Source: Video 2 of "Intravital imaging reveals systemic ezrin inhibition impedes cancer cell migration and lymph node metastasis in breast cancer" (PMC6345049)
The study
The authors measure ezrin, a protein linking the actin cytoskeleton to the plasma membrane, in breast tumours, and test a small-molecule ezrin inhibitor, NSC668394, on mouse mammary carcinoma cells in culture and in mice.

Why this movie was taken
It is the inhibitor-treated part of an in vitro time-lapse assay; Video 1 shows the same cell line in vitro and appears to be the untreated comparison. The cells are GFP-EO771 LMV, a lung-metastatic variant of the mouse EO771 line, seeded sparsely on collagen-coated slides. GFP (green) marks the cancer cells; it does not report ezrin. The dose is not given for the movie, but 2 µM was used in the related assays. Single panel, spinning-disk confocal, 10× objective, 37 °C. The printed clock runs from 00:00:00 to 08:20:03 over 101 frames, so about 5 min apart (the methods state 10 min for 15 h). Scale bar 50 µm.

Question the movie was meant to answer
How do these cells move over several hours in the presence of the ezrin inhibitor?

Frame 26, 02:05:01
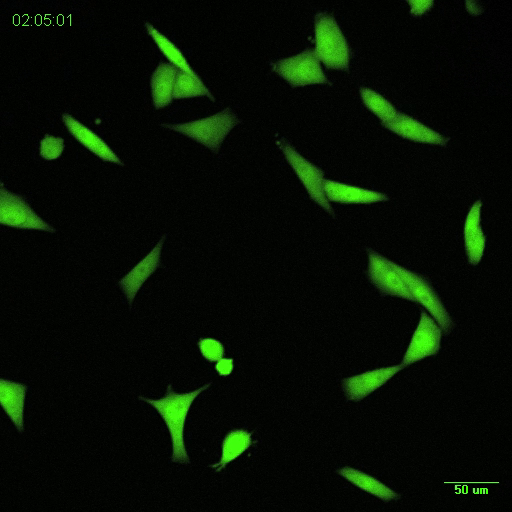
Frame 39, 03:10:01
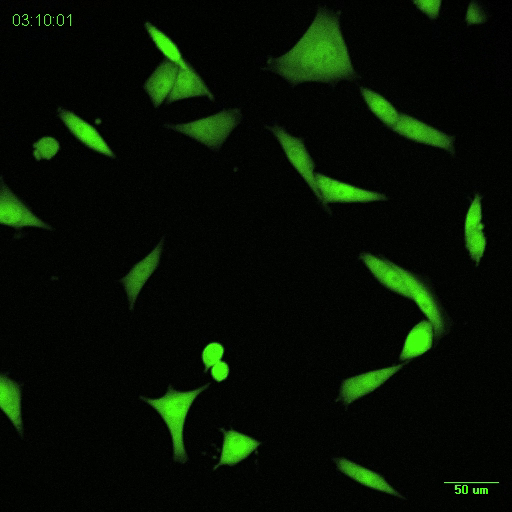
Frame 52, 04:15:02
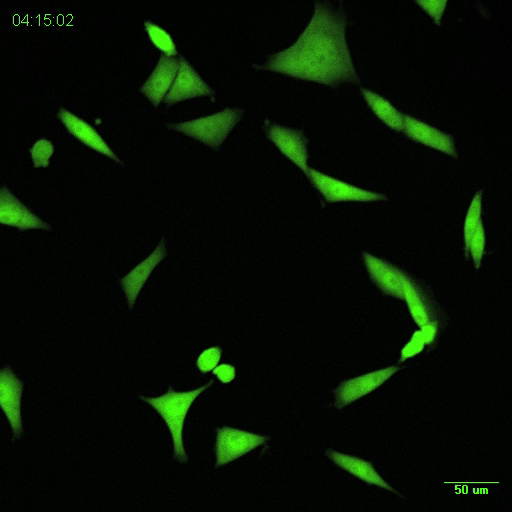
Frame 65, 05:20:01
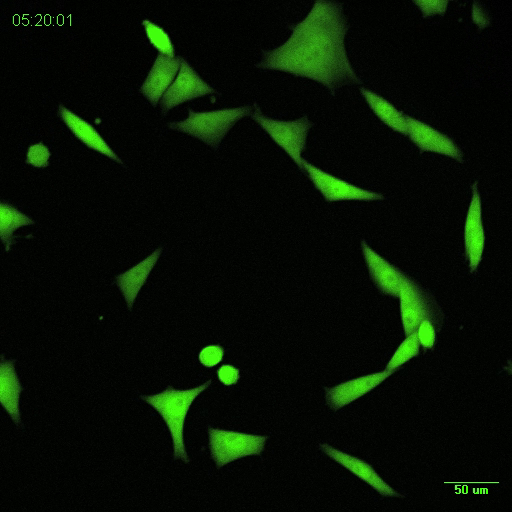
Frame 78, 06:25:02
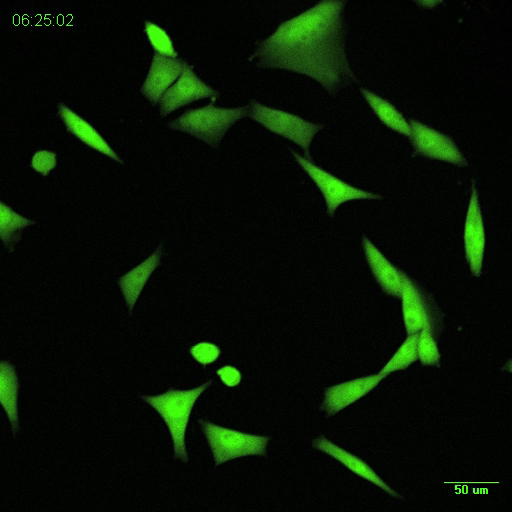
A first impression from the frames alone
Two spread neighbours become one large cell, after keeping a narrow contact for about two hours. Seen: the rounded pair spreads as two bodies joined at a narrow contact. Between about 02:05 and 02:35 that contact widens and the notch fills, leaving one broad triangular cell. No border returns in more than 5.5 h. The earlier notes record the nucleus-like zones drawing together. Known: cytokinesis can regress when an intercellular bridge fails, and the cell is then binucleate. Inference: if these are recent daughters, regression came late, after both had respread, with the bridge reopening as a channel. Fusion of unrelated cells or stable overlap remain possible. A link to ezrin is speculation from one case.

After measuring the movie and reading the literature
Two new sister cells merge back into one
In one of six pairs of sister cells whose outcome could be followed, the two cells spread side by side for about two hours, then their border disappeared within about 30 minutes and they stayed one large cell, apparently with two nuclei, for the remaining 5.5 hours.

The tests that would settle this are missing: no membrane, midbody or DNA label, no photobleaching, and the mitosis came before the first frame. What follows concerns one pair of cells, out of six sister pairs followed in two movies.

A dividing cell must finally cut the thin bridge between its daughters. If that fails, the daughters can fall back into one cell with two nuclei. The first reader proposed that this happened late in a movie of mammary carcinoma cells treated with an ezrin inhibitor. The visible event is confirmed; its mechanism is inferred.

The pair begins bright and bilobed inside a spotted footprint, like cells caught just after furrowing. Both daughters flatten, with a dark border between them. At 1:45 the border is 0.27 of nuclear brightness. It then fills from one end, reaching 0.48, 0.72, 0.92 and 1.0 at frames 26, 28, 30 and 34. A dark-line detector finds the border in 6 of 7 frames before the merge, 0 of 8 during it and 4 of 67 afterwards; those four lie at the flank, not between the nuclei. It finds known borders in 28 of 30 and 23 of 26 frames. Two nucleus-like zones draw together and are still seen side by side hours later.

Some measurements do not help. Area rises through the merge, but it also rises in a visible overlap in the untreated movie, so area cannot exclude overlap. The contact at frame 22 is as dim as between sisters that stay apart (0.22), so no bridge is shown. Late regression remains the best explanation, at about 75%; re-fusion after a completed cut and hidden overlap remain.

The drug is not implicated. Late merging occurs in 1 of 3 treated and 0 of 3 untreated pairs, too few to compare. One of four untreated divisions fails differently: a rounded cell becomes lobed for about an hour, rounds up and spreads as one.

The paper does not report it. Its text concerns migration; Fig. 2 plots tracks and viability; Fig. S3C counts mitoses without outcomes; Figs S2 and S4 concern mice.

The phenomenon is known. In human mammary epithelial cells, regression made binucleate cells 4.6-12 h after anaphase; hepatocytes regress late; unprovoked failure occurs in 0.3-0.4% of control cancer cells. What is left as new is one clear example in this mouse line, of modest interest.

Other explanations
1. Re-fusion of sisters after a completed cut. For: two hours of separate spreading, contact as dim as in separated sisters. Against: no sign that abscission occurred; it needs a fusion event. Cannot be separated from the leading reading here. About 13%.
2. Stable overlap or tight packing with an unseen border. For: one plane at 10x; the area test does not exclude it, since a visible overlap in Video 1 also showed rising union area; Video 2 top-left cells overlap at f1 and unfold by f12. Against: no line between nuclei while the same detector finds known borders in 28 of 30 and 23 of 26 frames; brightness spread falls through the merge; no separation in 5.5 h. About 8%.
3. Fusion of unrelated cells. Against: footprint, matched bodies. About 3%.
4. Saturation, splice or focus artefact. Against: a check. About 1%.
5. Inhibitor effect (a cause, not a competing event). Late merge 1 of 3 with drug, 0 of 3 without: uninformative. Counting any failure, 1 of 3 against 1 of 4.

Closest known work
Nearest: PMC3343085 (passages opened). Human mammary epithelial cells: after bleomycin, persistent chromatin bridges led to furrow regression and binucleation 4.6-12 h after anaphase (n = 3 of 14 tracked to that fate... 3 binucleate cells). Same: mammary epithelium, regression hours after furrowing, binucleate product. Differs: human, damaged DNA, labelled chromatin, known bridge. Left as new: only one further example, in mouse EO771-LMV, with spreading of both daughters seen first.
PMC11090133 (opened): late regression gives binucleate human hepatocytes, 5-8% of M phases. Differs: organoids, programmed.
PMC6721694 (opened): spontaneous cytokinesis failure 0.3% in MGC-803 and 0.4% in MCF-7 controls; heat raises it; cell fusion also filmed. Same: unprovoked failure in cancer cells.
PMC5432067 (opened): cites re-fusion of tethered sister cells in Hodgkin lines (the original, Rengstl 2013, not opened).
PMC5438690 (opened): in spheroids daughters return to one round cell within 64 min; resembles the Video 1 failure.
PMC5412395 (opened): review, v-Src furrow regression. PMC4910772 (opened): nanotube-induced binucleation, 0% at the lowest dose.
Searches for ezrin or NSC668394 with binucleation and for EO771 found no direct match.

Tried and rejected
Area as a test against overlap: withdrawn, since a visible overlap in Video 1 also showed rising area. Two-body mixture segmentation and automatic nuclear finder: fail once the cells merge. Threshold-sweep on reference pairs: picked noise or neighbours; replaced by the seeded measure. First crop of the bottom pair cut the upper cell; redone.
Measurements against the reading: f22 contact no brighter than in separated sisters; area not discriminating; dark-line hits in 4 of 26 frames at f35-60 (flank, not between nuclei); Video 1 sisters' border reached 0.77 at f52 without merging; brightness spread returned to 1.64 at f40.
Drug specificity: not supported. A Video 1 cell rounds, is lobed at f23-34, re-rounds at f36 (area 508 px f22, 507 px f36) and spreads as one. Regression and slippage with blebbing cannot be told apart there.

